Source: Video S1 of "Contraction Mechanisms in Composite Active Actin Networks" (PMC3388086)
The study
The authors mix purified actin, myosin-II motor filaments and crosslinking proteins in a cell-free system, and compare how polar (fascin) and apolar (cortexillin-I) crosslinkers, alone or combined, affect network structure and dynamics from the molecular to the macroscopic scale.

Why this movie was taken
It is the large-scale view of the network with cortexillin-I as the only crosslinker. There are no cells. One droplet, 1.5 µl by the methods, sits in dodecane oil and contains 10 µM actin, 1 µM Dictyostelium cortexillin-I and 0.1 µM myosin-II, with ATP kept constant; actin and myosin are from rabbit muscle. Actin filaments are labelled with Alexa Fluor 488-phalloidin, shown in greyscale (brighter means more labelled actin). Single-panel widefield fluorescence, 10x objective. The file opens with a title card over a false-colour still, which is not a data frame. Frames were captured every 1.19 s; a printed clock, apparently min:s, reads 09:53 at the end. Playback speed is not stated. Scale bar 500 µm.

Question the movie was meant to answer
How is actin distributed across the droplet, and does this change over time when cortexillin-I and myosin-II are both present?

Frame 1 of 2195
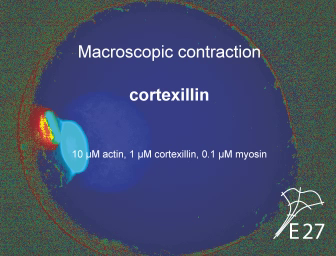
This is a minimal actomyosin gel, with no cells: actin filaments, myosin-II motor filaments and the crosslinker cortexillin-I share one aqueous droplet in oil. Bipolar myosin-II filaments spend ATP walking toward barbed ends, and so slide filaments of opposite polarity past one another. Motors and ATP alone are reported not to reorganise an actin solution in this kind of system; crosslinks are needed as well (PMC3162599). Cortexillin-I, a coiled-coil dimer, is an apolar crosslinker: it joins filaments whichever way they point, so its bundles should contain antiparallel pairs that motors can work on. At one crosslinker per ten actins and one myosin per hundred, with ATP held constant, the experiment asks whether molecular forces add up to movement of actin across a droplet more than a millimetre wide, or stay local. Alexa 488-phalloidin reports where filaments are, and also stabilises them.

The system's present state cannot be read yet, because this is a title card over a false-colour still. That still shows several nested, smooth outlines of different size and shape, the smaller ones crowded toward one edge of the droplet, so it may overlay several stages rather than show one moment. Together with the words "macroscopic contraction", this suggests the network can collapse, but the starting distribution and the order of events must come from the data frames.

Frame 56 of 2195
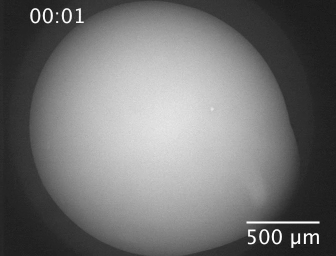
The actin still fills the whole droplet as a continuous network, so this is the starting distribution the title still could not give. At 00:01 on the clock, phalloidin signal spans the roughly 1.8 mm droplet out to its boundary, with no cleared rim, gaps or coarse clumps. The gradual dimming toward the edge probably reflects the thinner droplet there, since widefield signal sums through depth, rather than actin drawn to the centre.

Actin is probably already polymerising and being joined by cortexillin-I, with myosin-II beginning to pull, but single filaments and small bundles are too fine to see at this magnification. Uniform actin here therefore does not mean idle motors: stress may be present but not yet large or connected enough to move the network. Two small irregularities stand out, a bright speck, perhaps an actin aggregate, and a faint denser streak near the bulging side. One frame cannot show whether either is an early contraction site.

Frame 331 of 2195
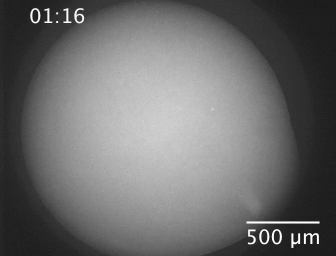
The network has not contracted: over these 75 s actin stays continuous to the droplet boundary, with no clearing behind it and no bright foci. Beneath that calm it has started to coarsen, since a very fine, low-contrast graininess, flat for the first minute, grows by about 30% between roughly 01:02 and 01:17. Filaments are probably being gathered into small clusters or bundles by cortexillin-I, myosin-II or both, while any pulling still stays local or cancels out. In the study's droplet without crosslinker (Video S2) this graininess does not rise over the same minute.

What moves most is the droplet itself. Its rounded side, opposite the bulge, advances outward by roughly 50 µm, quickly at first and then more slowly, while the bulging side barely shifts. That decelerating spread looks like passive settling against the substrate, since a contracting gel would be expected to pull actin inward. The faint streak shifts toward the nearby edge, mostly early on, so it is probably carried by the same flow. The bright speck stays put while the fluid spreads; it may be stuck to a surface or held in a part of the network that is not flowing. The overall dimming fits mainly bleaching, because the droplet without crosslinker dims by a similar amount.

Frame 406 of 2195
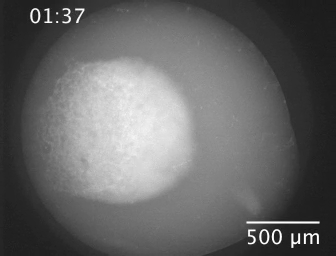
The network now contracts as one body: myosin-II sliding filaments between cortexillin-I links adds up to movement over hundreds of micrometres. The fine graininess deepens into visible mottling from about 01:20, probably as filaments are gathered locally into denser clusters. By 01:25 to 01:26 the gel is separating from the bulging side of the droplet, and by 01:37 it has shrunk to a brighter mass about 1 mm across. Its free edge retreats at roughly 50 µm/s, then about 35 µm/s, perhaps as the compacted gel resists further compression.

The droplet outline holds, so the gel squeezes out solvent rather than shrinking the drop. The opposite side moves far less, suggesting residual adhesion there. As the gel leaves, the vacated fluid loses only about a fifth of its local signal, so much of the fluorescence is not swept along; it could be unconnected filaments, free dye or glare from the gel. Local coarsening came some 20 s before bulk movement, which fits clusters linking up until connectivity crosses a threshold; theory also makes connectivity decide whether motors can contract a network (PMC9119625).

The faint streak stays behind, so it lies outside the contracting network. The bright speck is drawn back with the gel, so it was held in the network.

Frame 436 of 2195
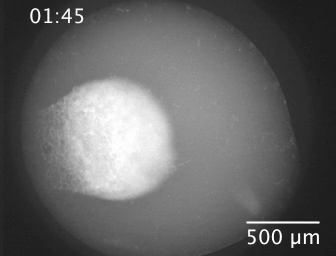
Myosin-II keeps compacting the cortexillin-I-linked gel, but more slowly: the free edge retreats about 130 µm in 8 s, near 16 µm/s, roughly half the previous rate. The gel brightens as it narrows from about 1 mm to 0.85 mm across, so contraction is concentrating actin. Slowing is expected as denser actin resists compression and solvent drains through smaller pores, although fewer productive filament pairs for the motors could also contribute.

Contraction is clearly lopsided. The end toward the nearby droplet edge barely moves and is drawn into a tapering, coarse, porous mesh, while the free end becomes rounded and dense. This supports the idea of residual adhesion: the anchored mesh probably bears tension and cannot condense until it detaches or breaks.

A thin fibre, previously overlapping the gel, now projects from its free margin. It holds its position as the gel withdraws, so it is probably a surface-bound bundle left behind rather than a newly extended one.

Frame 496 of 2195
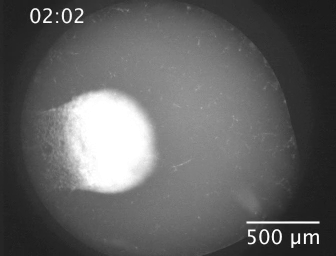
Myosin-II is still compacting the gel, but the free edge now retreats only about 130 µm in 17 s, near 7 to 8 µm/s, about half the preceding rate. The dense body narrows from about 0.85 to 0.7 mm across while its outline stays smooth, so the network probably still transmits force as one connected body against growing resistance. Its interior now saturates the image, so brightness no longer measures how concentrated the actin has become.

On the anchored side, the mesh holds its ground: its pores and strands keep the same pattern and move by no more than a few micrometres, although the tether lies between a contracting body and the droplet edge. It therefore is not visibly stretching, and probably is fixed to a surface along much of its area. Its strands stand out more against the dimming haze between them, and a taut-looking strand marks one margin. No detachment is visible.

The thin fibre now lies clear of the gel in its old position, supporting a stationary bundle left behind. Similar short threads become clearer throughout the vacated fluid, probably small cortexillin-linked bundles outside the main network, either newly assembling or simply less obscured.

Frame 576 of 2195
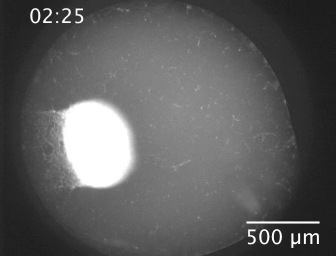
Myosin-II is still compacting the gel, and the earlier sharp slowing has nearly levelled off. The free edge retreats about 140 µm in 23 s, fairly steadily at 6 to 7 µm/s, while the dense body shortens along its long axis from about 0.7 to 0.6 mm. Motors therefore still find filaments to slide against growing resistance, but saturation hides how dense the actin has become.

The free side moves toward the anchored side because that mesh still holds its ground: its large pore and the strands around it keep their places throughout. The loosely packed zone between mesh and body disappears into a sharp margin, probably as its actin is pulled into the body. Small gaps at this junction may mark weakening links, but the mesh has not detached. The marginal strand now runs straighter to the droplet edge, consistent with tension.

Outside the gel, threads stay in place and a few more become visible, perhaps as leftover filaments bundle through cortexillin-I. They are apparently too disconnected from the gel to be pulled in.

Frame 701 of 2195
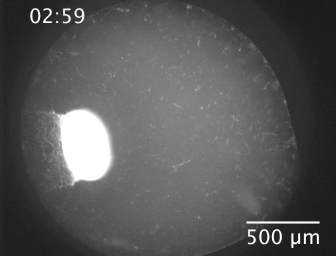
Myosin-II is still compacting the dense body, but contraction has slowed again: the free edge moves about 150 µm in 34 s, a fairly steady 4 to 5 µm/s. The body shortens along both axes, from about 0.6 × 0.48 to 0.49 × 0.35 mm, cutting its projected area by roughly 40%. Such slow creep fits motors working against a stiffening network that drains slowly, though saturation still hides its density.

The anchored margin shifts only slightly toward the mesh, whose large pore stays put. The two corners where body meets mesh remain pinned as the body shrinks, leaving shoulders that narrow into pointed attachments. This supports tension concentrated at those corners, with neither released.

In the vacated fluid, threads near the bulging side become longer and clearer without being drawn in, strengthening the case for slow bundling of leftover actin, probably by cortexillin-I.

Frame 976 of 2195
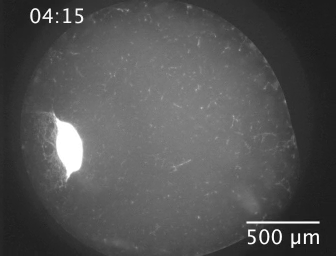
Myosin-II continues to compact the gel, more slowly but without stalling: the free edge retreats about 195 µm in 76 s, at a nearly constant 2.5 µm/s. The dense body shrinks from about 0.49 × 0.35 to 0.36 × 0.18 mm, excluding its pointed ends, so its projected area falls by about 60%. Motors are therefore still shortening an already dense network, although its depth and, because of saturation, its density are unknown.

The body becomes a spindle because both corners stay attached while the gel between them contracts, leaving concave, tapering shoulders. The upper attachment holds, but the lower creeps some 40 µm toward the mesh, so it probably yields slowly without breaking. The anchored margin also bows slightly into the mesh, suggesting that links along its length carry tension, not just the corners I emphasised. The large pore stays put while the mesh beside it narrows, consistent with more actin being drawn into the body.

The outlying threads barely change, so their apparent bundling has largely levelled off.

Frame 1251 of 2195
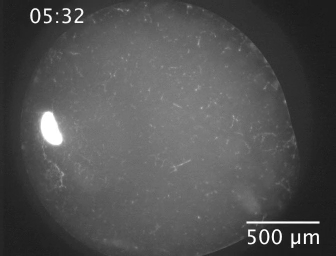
Myosin-II keeps compacting the gel, but its anchorage now gives way step by step, so the dense body is hauled toward the droplet edge as well as shrinking. The lower attachment parts first, by 04:27, and leaves a kinked bundle in the old mesh; the freed lower end then retracts about 85 µm over the next 23 s. Load passes to a second tether, a spur drawn from the body's lower flank to the rim of the large pore. That rim collapses at about 04:52 and the spur is gone by about 04:57. The upper attachment holds: between 04:53 and 05:07 the body shifts some 70 µm toward it and outward, most of it after the spur lets go, and the pointed neck disappears as the body's upper end reaches that anchor. Most of the mesh disappears too, partly covered by the body and probably reeled in as its links failed. The mesh was therefore a temporary anchor.

The free edge advances at about 2 µm/s, pauses as the lower attachment parts, reaches about 6 µm/s during the shift, then nearly stops. That burst is mainly movement of the whole body, since its anchored side moves the same way, but its area also falls by about a fifth. The body ends near 0.24 × 0.1 mm, a tilted bean, perhaps because it compacts unevenly or remains tethered at its upper end. Outlying threads remain in place.

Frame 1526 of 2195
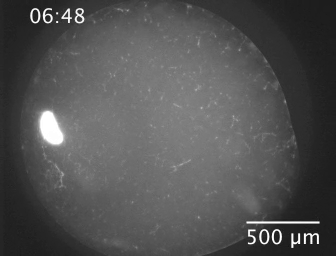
Contraction has essentially stopped. Over these 76 s the dense body keeps its length of about 0.24 mm, its bean shape and its place beside the droplet edge, where earlier intervals of similar length brought clear shrinkage. A few micrometres of apparent broadening is within what glare around a saturated object could produce, so I would not call it swelling. With ATP held constant, fuel exhaustion is not the obvious cause. More probably the packed, cortexillin-linked actin now resists as strongly as myosin-II pulls, or few slidable filament pairs remain. Rearrangements inside the body would be hidden by saturation.

The gel does not spring back or round up, so it behaves like a solid, held by crosslinks, continuing motor tension or both. The body now covers only about 1% of the droplet's projected area.

The kinked bundle and scattered threads also stay put, and the diffuse signal persists: the remaining actin is neither recruited nor building a second contracting network.

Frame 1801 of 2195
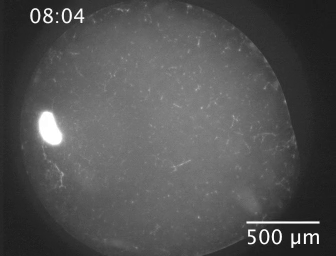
The gel stays in its contracted endpoint: through another 76 s with ATP maintained, the dense body keeps its 0.24 mm length and bean shape, neither compacting measurably nor relaxing. This strengthens the view that compaction has reached a plateau, with myosin-II pulling balanced by packed, cortexillin-linked actin or left with few filament pairs it can slide. Saturation still hides any internal rearrangement.

The body does creep about 8 µm toward the nearby droplet edge, steadily, at roughly 0.1 µm/s. Both its sides shift together, so this is translation rather than contraction. Neighbouring threads and the kinked bundle keep their places, which argues against stage drift or a flow carrying everything. A remaining attachment may be drawing the body outward, or it may be slowly sliding along the droplet surface; the frames cannot separate these.

The scattered bundles neither grow clearly nor join the gel, so actin remains split between one dense body and a sparse, unrecruited remainder.

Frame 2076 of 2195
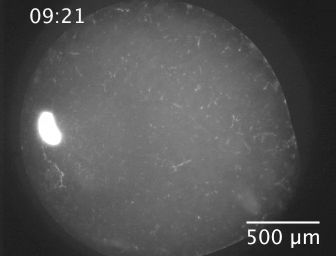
The contracted gel holds its endpoint again: over another 77 s the dense body keeps its 0.24 mm length and bean shape. The plateau has now lasted nearly four minutes, about as long as the contraction itself, with no elastic recoil. The body's apparent width has crept up by some 10 to 15 µm since 05:33 while its length has not changed. This could be growing glare or a focus change around a saturated object, or a slight sideways relaxation, and the frames cannot separate these. The overall persistence still suggests a mechanically arrested, solid-like state, in which cortexillin-I links, packed filaments and perhaps residual myosin-II tension hold the actin together. The motors may still be cycling ATP without net shortening, or have run out of filaments to slide.

The body's creep toward the droplet edge continues but is weaker, roughly 5 µm, or about 0.06 µm/s, with both sides moving together. This is close to the limit of what can be measured, but it fits a residual tether or surface contact that is slowly settling.

The kinked bundle and scattered threads stay in place and remain separate from the gel. The leftover actin therefore still lacks the connections, or the motor activity, to contract.

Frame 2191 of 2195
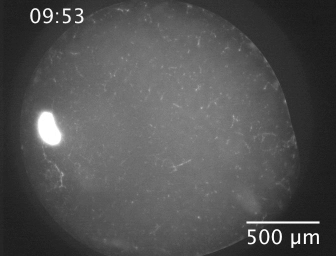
The contracted gel stays arrested to the end of the recording: over these last 32 s the dense body keeps its 0.24 mm length, bean shape and place, and the kinked bundle and scattered threads do not move. Any continued creep at the earlier 0.06 µm/s would amount to only about 2 µm, too little to tell from rest. The plateau, now more than four minutes, has outlasted the contraction, so the collapse is not reversed on this timescale.

The movie's answer is that evenly spread actin coarsens and then, after more than a minute, collapses into one compact mass beside the droplet edge. Gathering is not complete: sparse bundles remain, and the cleared fluid still gives roughly half its starting signal, although free dye, glare and bleaching all bear on that figure. Cortexillin-I links therefore probably hold filaments together well enough for myosin-II forces to add up across the droplet, while still letting filaments rearrange. The same study's droplet with actin and myosin-II but no crosslinker (Video S2) stays spread for the same time, becoming only mottled, so the crosslinker is needed under these conditions. This movie does not test removal of myosin, and saturation prevents estimating what fraction of the actin was gathered.

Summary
Bipolar myosin-II filaments use ATP to slide actin filaments, and cortexillin-I probably links filaments of either orientation well enough for those local forces to add up. Actin filled the roughly 1.8 mm droplet evenly at 00:01 and stayed spread for over a minute while the network probably built connections. A faint graininess grew from about 01:02 and became visible mottling by about 01:20. From 01:25 the network pulled inward as one body, reaching about 1 mm across by 01:37. The free edge slowed from roughly 50 µm/s to 4–5 µm/s by 02:59, as expected if dense actin resists compression and drains slowly. A mesh on the opposite side kept its pattern and anchored the gel, making contraction lopsided. Its tethers failed in turn: the lower attachment by 04:27, then a second one at the rim of a large pore by about 04:57. Around that second failure, between 04:53 and 05:07, the body was hauled about 70 µm toward the remaining anchor. After about 05:30 it kept its 0.24 mm length and bean shape until 09:53, creeping only slightly outward. Sparse bundles and diffuse signal stayed outside.

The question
Actin distribution changes from nearly uniform (frames 56 and 331) to one compact mass beside the droplet edge, covering about 1% of the droplet's projected area (frames 1526–2191). Frames 406–1251 show the collapse.

The movie answers clearly that the distribution changes, and when. It answers only partly how much actin moves. The body saturates the image, and the cleared fluid keeps about half its starting signal, against about 70% in the droplet without crosslinker, which shows dimming alone. That residue could be filaments, free dye or glare. The need for a crosslinker is supported by that companion droplet (Video S2), which stays spread and becomes only mottled. Fascin also supports contraction (Video S4), into a larger mass over this time, so an apolar crosslinker is not the only kind that works. This movie does not test removal of myosin-II.

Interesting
1. Bulk contraction starts after more than a minute, preceded by some 20 s of local coarsening. Clusters may have to link until network connectivity crosses a threshold. The delay and the order are clear, the cause is a guess. Mottling alone is not enough, since the droplet without crosslinker also becomes mottled, later, without contracting. Vary cortexillin-I concentration, or activate myosin with light after different assembly times, and measure the delay.

2. Anchorage appears to decide where the gel ends up. The gel collapses toward the attached mesh, and the body shifts when links fail. I am fairly confident about the tether, but not what it binds. In light-activated actomyosin gels, force balance at the boundaries also steers contraction (PMC5067607). Passivate the droplet surface, or cut attachments by laser: a freed gel should recoil and finish more centrally.

3. The gel stops without recoil, while outlying bundles are never recruited. The body may be jammed or held by motor tension, and the bundles may lack connections or motors. The arrest is clear, these causes uncertain; a slight apparent broadening could be glare or slow relaxation. Add blebbistatin at the plateau to test for relaxation, using a far-red actin label because blue light inactivates the drug (PMC5067607), with shorter exposures so the body does not saturate. Label myosin and cortexillin-I to see whether bundles contain both.

